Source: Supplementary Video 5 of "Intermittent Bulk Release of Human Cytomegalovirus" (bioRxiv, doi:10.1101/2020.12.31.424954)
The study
The authors combine live fluorescence microscopy with 3D correlative light and electron microscopy in infected human foreskin fibroblasts (HFF) to ask where virus particles acquire their envelope and how they leave the cell. Earlier work saw virus particles inside large multivesicular structures whose fate was unknown.

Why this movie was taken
To follow such virus-marker-positive bodies in 3D at high time resolution. An HFF cell was infected (MOI 1) with HCMV-pp150-EGFP-gM-mCherry and imaged live at 96 h post-infection by lattice light-sheet microscopy, one whole-cell volume every 2.11 s. Green: pp150, a capsid-associated tegument protein. Red: gM, a viral membrane glycoprotein. Yellow/orange: overlap. Layout: first a 3D rendering, then three views in which a pale circle marks the same body: left, a section parallel to the growth substrate, its level changing to follow the body; middle, a 3D rendering with a moving camera; right, a static cross-section. Camera and section changes are not cell movement. The software grid is tilted 30° relative to the real cell orientation. No clock or readable scale is known.

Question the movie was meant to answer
What happens over time to the circled body, in position, shape and signal?

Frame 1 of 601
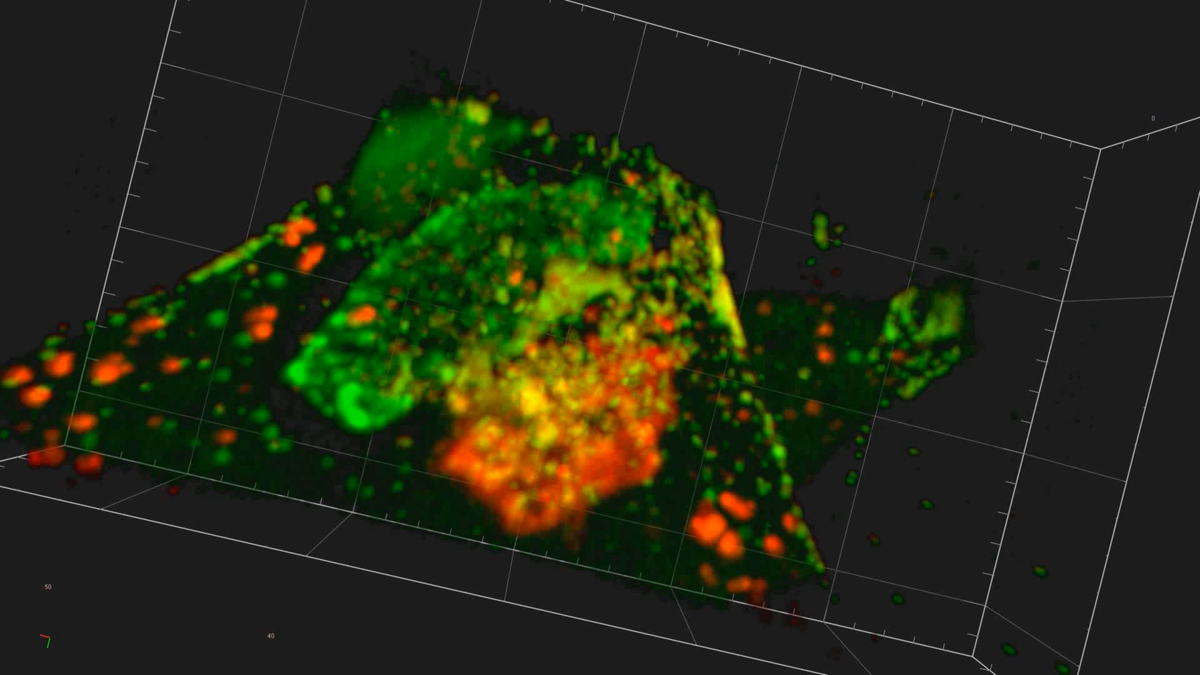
This fibroblast is four days into HCMV infection and has turned its secretory and endosomal membranes over to building virus. From other work, capsids assemble in the nucleus and acquire tegument, including pp150. In the cytoplasm they bud into membranes carrying glycoproteins such as gM, largely around the viral assembly compartment, a rearranged Golgi and endosome hub beside the nucleus. A virion budding into a vesicle ends up enveloped inside it, and fusion of that vesicle with the plasma membrane would release it.

All these stages seem to coexist here. A dense gM-rich mass studded with pp150 puncta is the assembly compartment, nestled against a large curved pp150-bearing region that is probably the indented nucleus. Small pp150 spots, possibly capsids or tegumented particles, are scattered through the thin cytoplasm, and both markers meet along the cell's edges, perhaps as virus material at the surface.

Out in the periphery, large gM-rich bodies with some pp150 sit singly or in clusters. They could be multivesicular bodies loaded with virus, but glycoprotein-laden endosomes or lysosomes would look similar, and light microscopy cannot resolve their contents. The experiment asks whether one such body stays put, is degraded, or reaches the plasma membrane and empties; a single frame cannot show this.

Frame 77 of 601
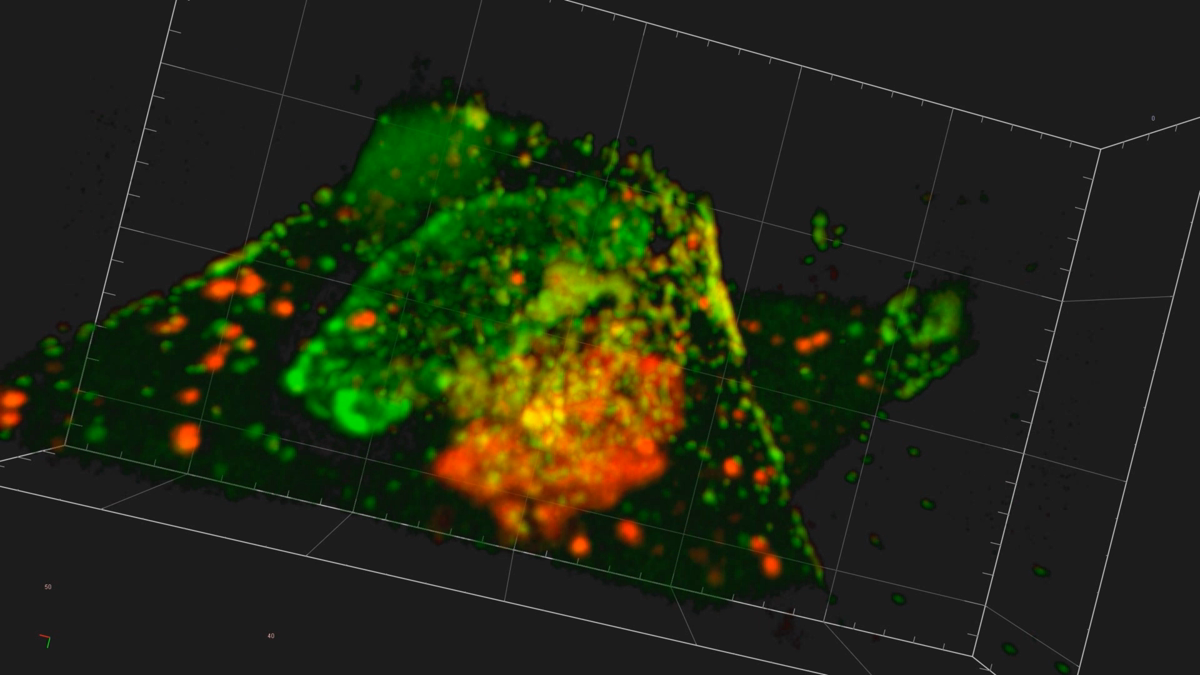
The infected cell is shuttling its large gM-rich peripheral bodies around the cytoplasm, so they behave as mobile membrane carriers rather than fixed deposits. A group on one side of the assembly compartment loosens and disperses, while others gather near the opposite cell edge and later partly separate. This speaks for transient contact rather than wholesale fusion, though individual mergers would be hard to exclude. Fewer bodies remain at the far tip, and some appear to have shifted inward. Motor-driven transport along microtubules, in both directions, probably explains this, but the filaments are unlabelled.

By contrast, many pp150 spots with little gM barely move, as do the nuclear region and the assembly compartment as a whole. The immobile spots may therefore be particles held at the cell surface or substrate rather than free cytoplasmic capsids, as I first suggested.

No body is yet singled out, and none can be seen releasing its contents; a vanished body may simply have moved away.

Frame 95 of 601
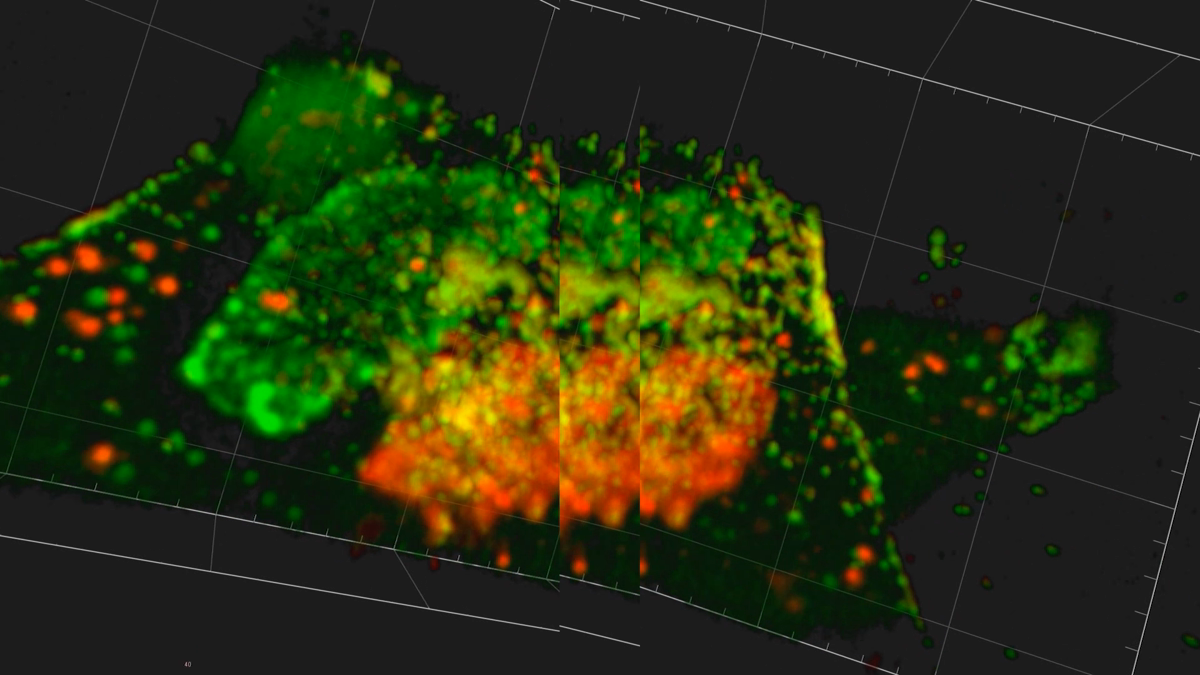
The infected cell keeps its assembly compartment in place while its gM-rich peripheral bodies continue to change neighbours. The compartment is not growing: the view is separating into three copies, which duplicates its middle. Its dense gM mass and the patch where pp150 and gM overlap most strongly persist, as expected of a stable envelopment hub over this short interval.

In the cytoplasm beside the nucleus, two bodies that had been touching move apart, supporting transient contact over fusion for that pair. Nearer the lower cell margin, two other bodies draw close and later look like one, which could mean docking, fusion or simple overlap. A pair near the opposite edge stays together but changes orientation, so the two may be tethered or sharing a track. Microtubule motors remain the likely driver, though unseen here.

Many pp150 spots hold their positions, consistent with surface attachment. No body visibly releases its contents, and none is circled yet.

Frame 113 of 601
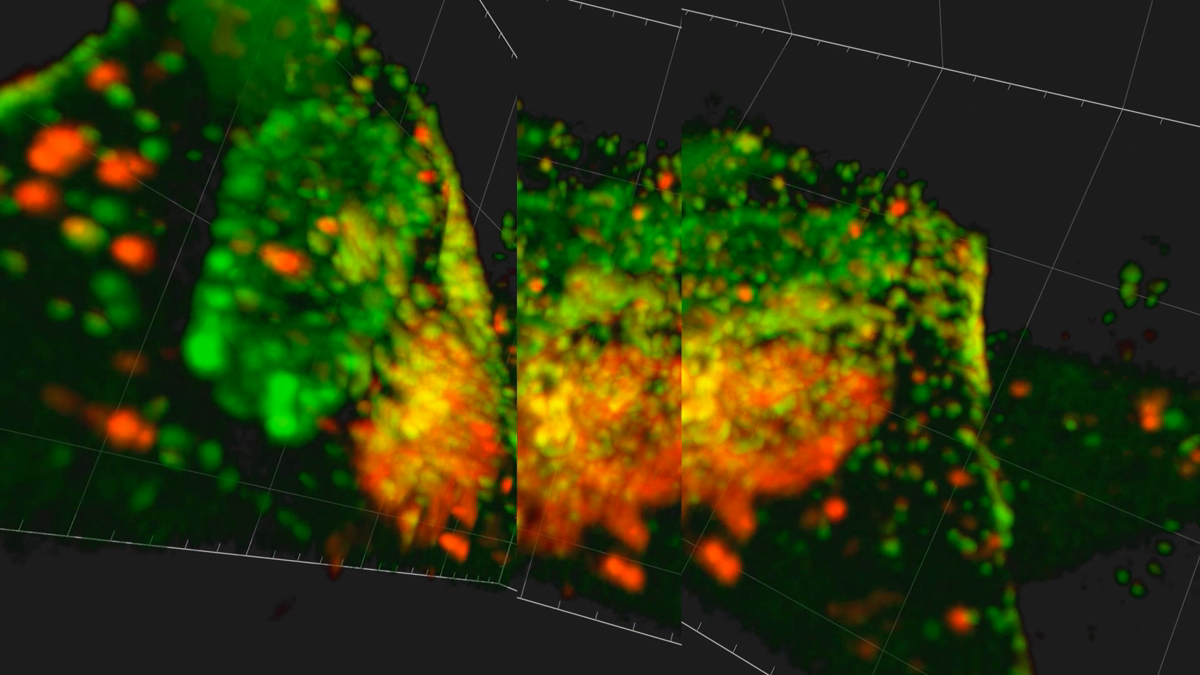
The assembly compartment appears to be exchanging gM-rich carriers with the surrounding cytoplasm while remaining in place as a whole. A compact gM-rich body comes into view just outside its lower border and stays nearby. Next to it, an elongated or paired body first lies against the border, then separates, leaving a short gM-bearing projection behind. This could be a carrier budding from the compartment, or one that had only paused there. The second is plausible because a similar spot lay just below the border at the start, and the changing viewpoint could also open part of the gap.

In the periphery beyond the nucleus, the large bodies remain discrete. One has both markers, so it may hold tegumented particles or virions, whereas its gM-dominated neighbours may carry mainly glycoprotein.

The nuclear region's apparent narrowing comes from camera rotation, not cell contraction. No circled body or release is visible yet.

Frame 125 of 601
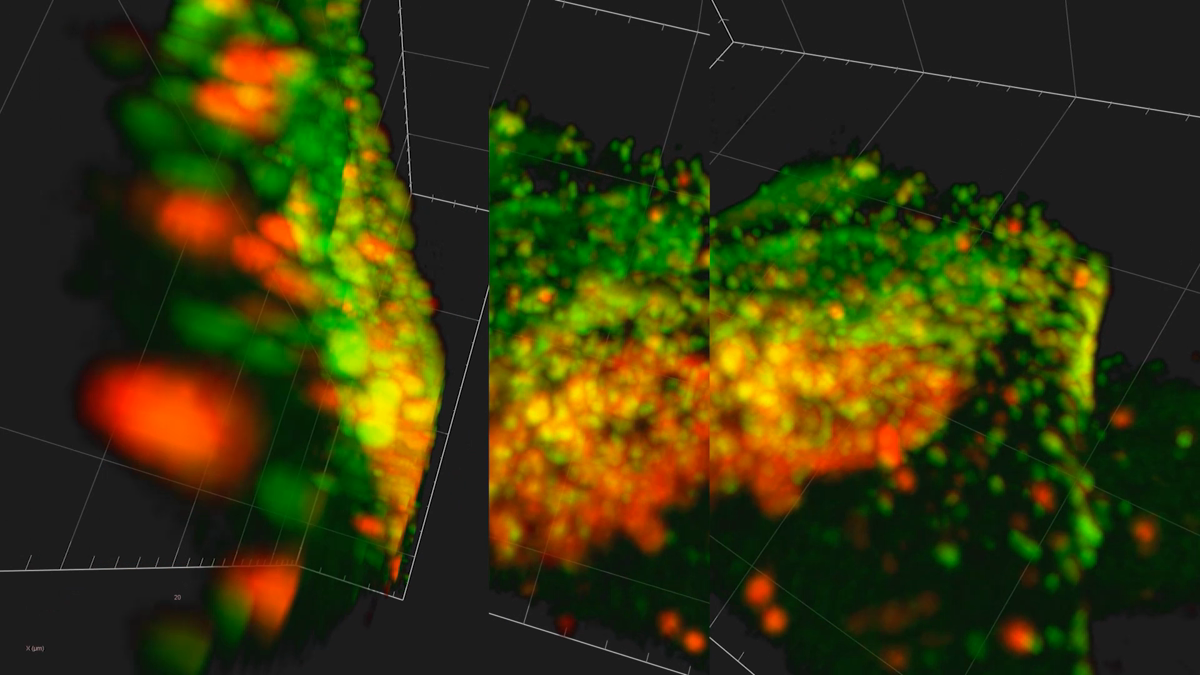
The assembly compartment appears to be trading membrane carriers with the cytoplasm in both directions. The elongated gM-rich body that had just left its lower border moves farther into the cytoplasm and resolves into two adjoining bodies, which stay close together. They may have been two carriers all along, travelling as a pair, though fission of one is possible. The gap opens in both of the right-hand views and exceeds their modest change in viewpoint, so true outward transport, probably motor-driven, is now more likely than a perspective effect. Meanwhile the compact body just outside the compartment comes to lie against its border. That could be docking or delivery of membrane, but overlap in depth would look the same.

On the other side of the nucleus, gM-rich bodies jostle and regroup, some beside pp150 spots, without clear fusion. Their apparent swelling comes from the camera approaching, so it is not evidence of cargo loading. No release is visible, and no body is circled yet.

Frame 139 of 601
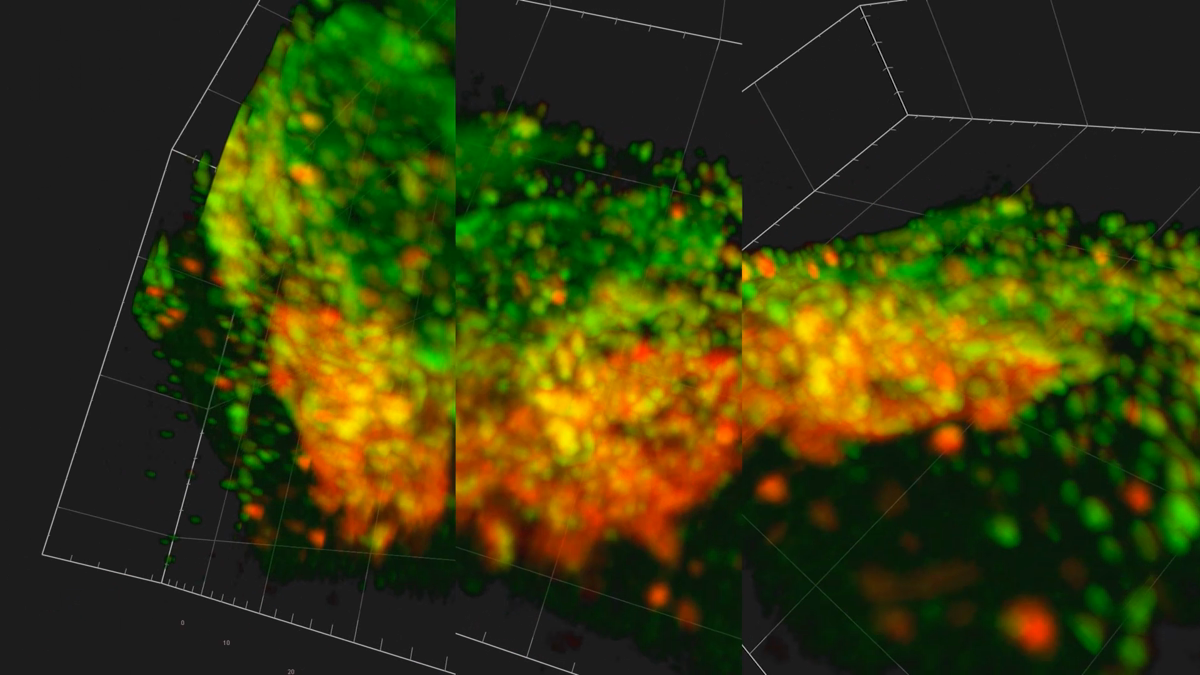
The fibroblast keeps exchanging gM-rich carriers around the lower border of its assembly compartment, and their movement proves reversible. One of the two adjoining bodies that had moved out together turns back and stops just short of the border, while its partner lags behind, so they were probably separate carriers rather than one rigid body. By the end a bright and a fainter body lie near each other again; the fainter may be the old partner, now deeper in the cell. Such reversals fit opposing microtubule motors, though neither motors nor tracks are labelled.

The compact body that had seemed to dock now stands out as a rounded body just off the border. It has therefore probably not merged with the compartment, but the tilting view may exaggerate the gap.

Turned edge-on, the imaged part of the cell is a thin sheet, so carriers always lie near a surface. No release is visible, and no body is circled.

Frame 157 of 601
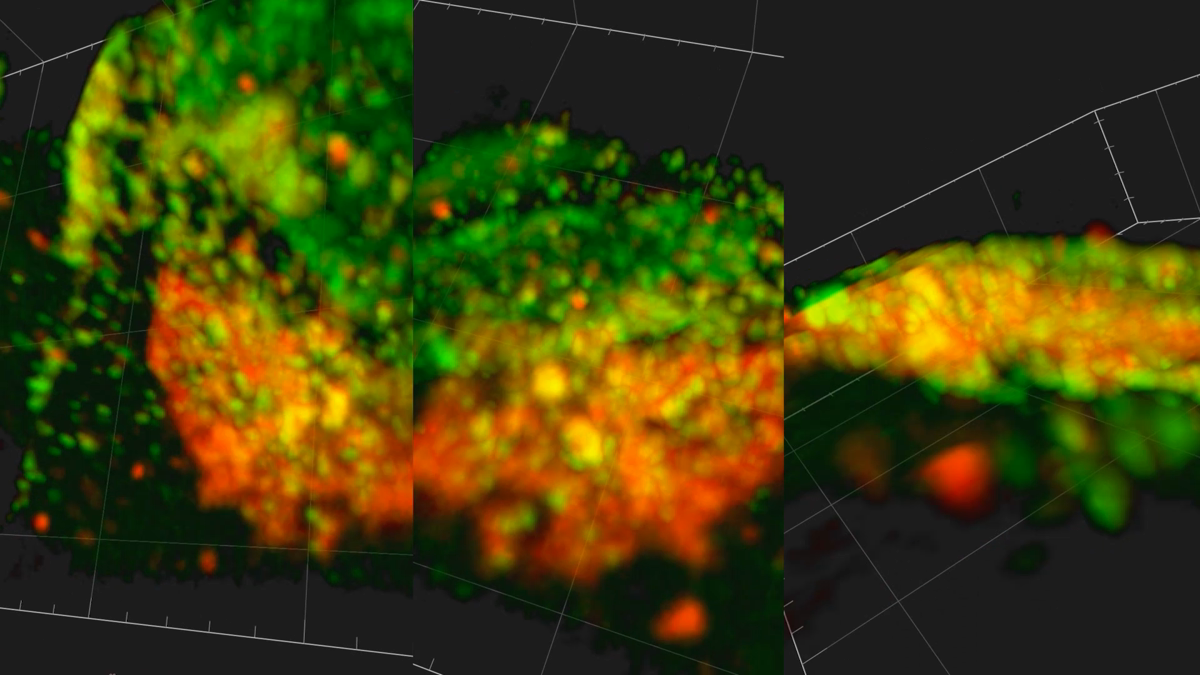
Two bright bodies carrying both pp150 and gM become distinct inside the assembly compartment, standing out from the mixed gM-rich mass by about frame 155. They could be multivesicular bodies loaded with virus, or dense clusters of virus and membrane, and the closer, turning view helps to separate them from their neighbours.

Traffic at the compartment's lower border reverses again. The brighter gM-rich body there comes up against a gM-bearing projection of the compartment, then pulls away, which suggests tethering or a pause rather than full fusion, although small membrane transfers would go unseen. Its fainter partner is no longer distinct, so the single, slightly elongated body that remains may be the two overlapping, docked or fused.

Small pp150 spots, some with little gM, are visible within the gM-rich mass and in the zone between it and the nuclear region. This fits tegumented capsids mingling with membranes where envelopment is thought to occur, but does not show budding. The gaps that open between compartment and nucleus follow the turning view, not loss of virus material. No body is circled or visibly empties.

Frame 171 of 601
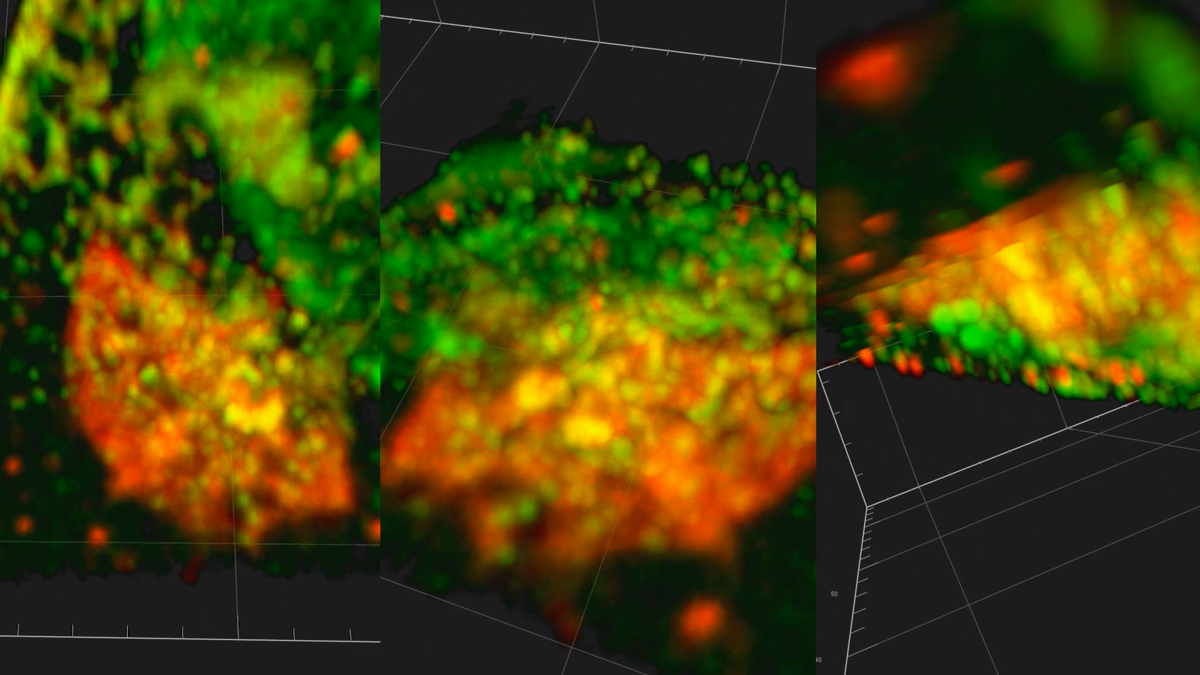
Pairs of membrane carriers keep meeting without clearly fusing. Beyond the lower border of the assembly compartment, the single gM-rich body briefly resolves into two side by side, then looks like one again. If it is the pair followed earlier, they had overlapped or docked rather than merged, though a newcomer passing by would look the same.

Inside the compartment, the two large bodies carrying both pp150 and gM seem to join from one viewing angle, where they line up into a bright crescent. From the other angle the pair stays apart throughout, so they are probably lying close together or overlapping in depth rather than fusing. Both markers together fit multivesicular bodies holding virions, but clustered virus and membrane would look alike.

Turned edge-on, the cell shows small gM-rich bodies and pp150 spots along one face. They could be carriers near the plasma membrane or particles already attached outside. Their sudden appearance comes from the new viewpoint, not a burst of release. No body is circled yet.

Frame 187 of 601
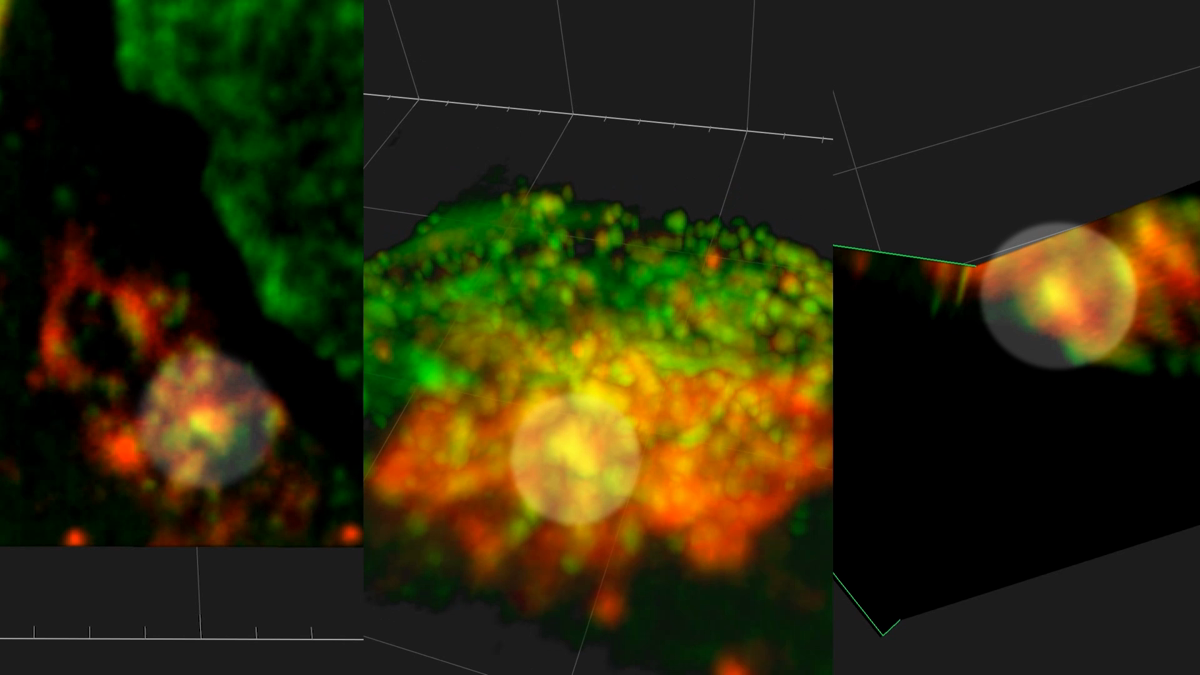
The circled body begins its tracked history inside the assembly compartment, carrying both pp150 and gM. It occupies about the same place as one of the dual-marker bodies noted earlier and is probably one of that pair. It holds its position among its neighbours, while its outline shifts from compact to somewhat elongated. That could reflect deformation, rotation or movement of virus inside it, but the thin section may also cut it differently. Both markers together fit a multivesicular body gathering enveloped particles, though it could also be particles clustered against its outer membrane.

The thin section shows that the compartment is not solid: gM-bearing membranes curve around gM-poor spaces, with pp150 spots between them. The finely mottled pp150 region opposite carries almost no gM, which strengthens its reading as the nucleus.

At the lower border, a gM-rich body approaches a projection of the compartment but is then hard to follow, so fusion is unproven. The circled body shows no sign of leaving or emptying; its apparent paling comes from the overlay.

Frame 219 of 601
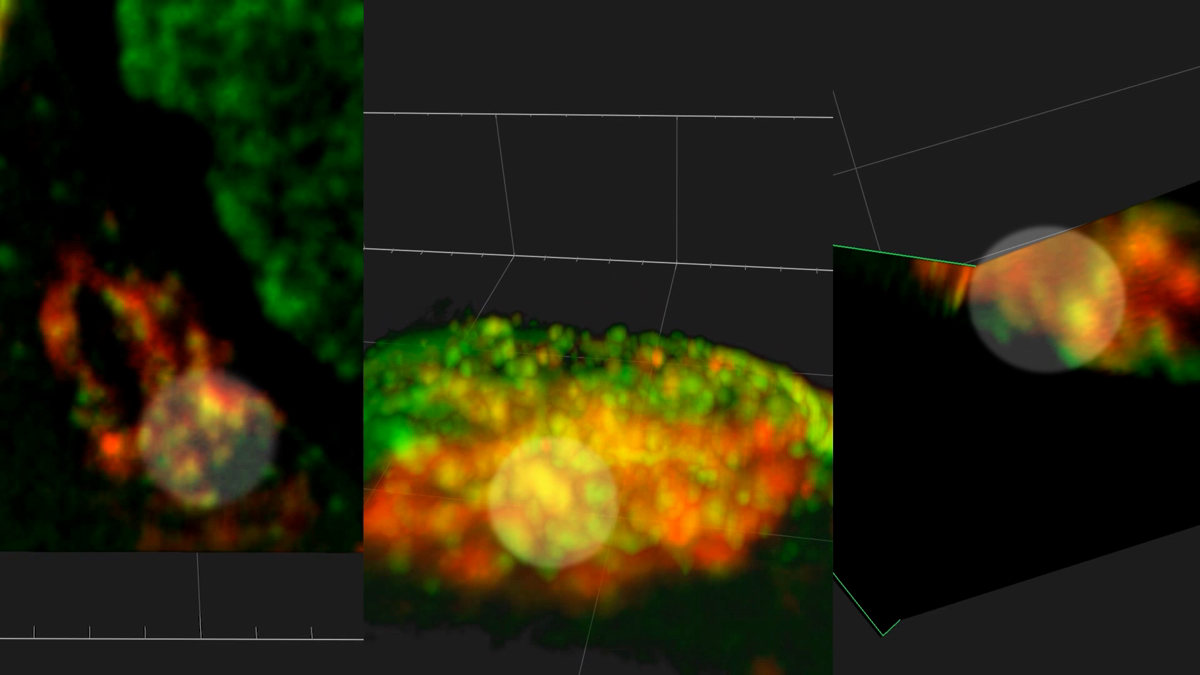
The circled body keeps its pp150 and gM together in one compact core, and late in the interval makes a brief step back toward the interior of the compartment. Until about frame 211 the core alternates between rounded and slightly elongated while holding its place. From about 213 it moves off-centre by roughly its own width, in the section that follows it and in the fixed cross-section alike, so a change of section level is an unlikely cause.

The core has not broken up: it remains a single bright patch near the edge of the circle, with gM-richer material against one side. The smaller dual-marker spots left around its old position are probably neighbours that it had outshone. A short reversal of this kind would fit a multivesicular body pulled by opposing microtubule motors, but a nudge from crowded neighbours is equally possible. No opening or loss of cargo is visible.

Nearby, the gM-bearing membrane around a gM-poor space becomes narrower, which could be remodelling or a slightly different level of the same compartment, since the section sinks slowly as it follows the body.

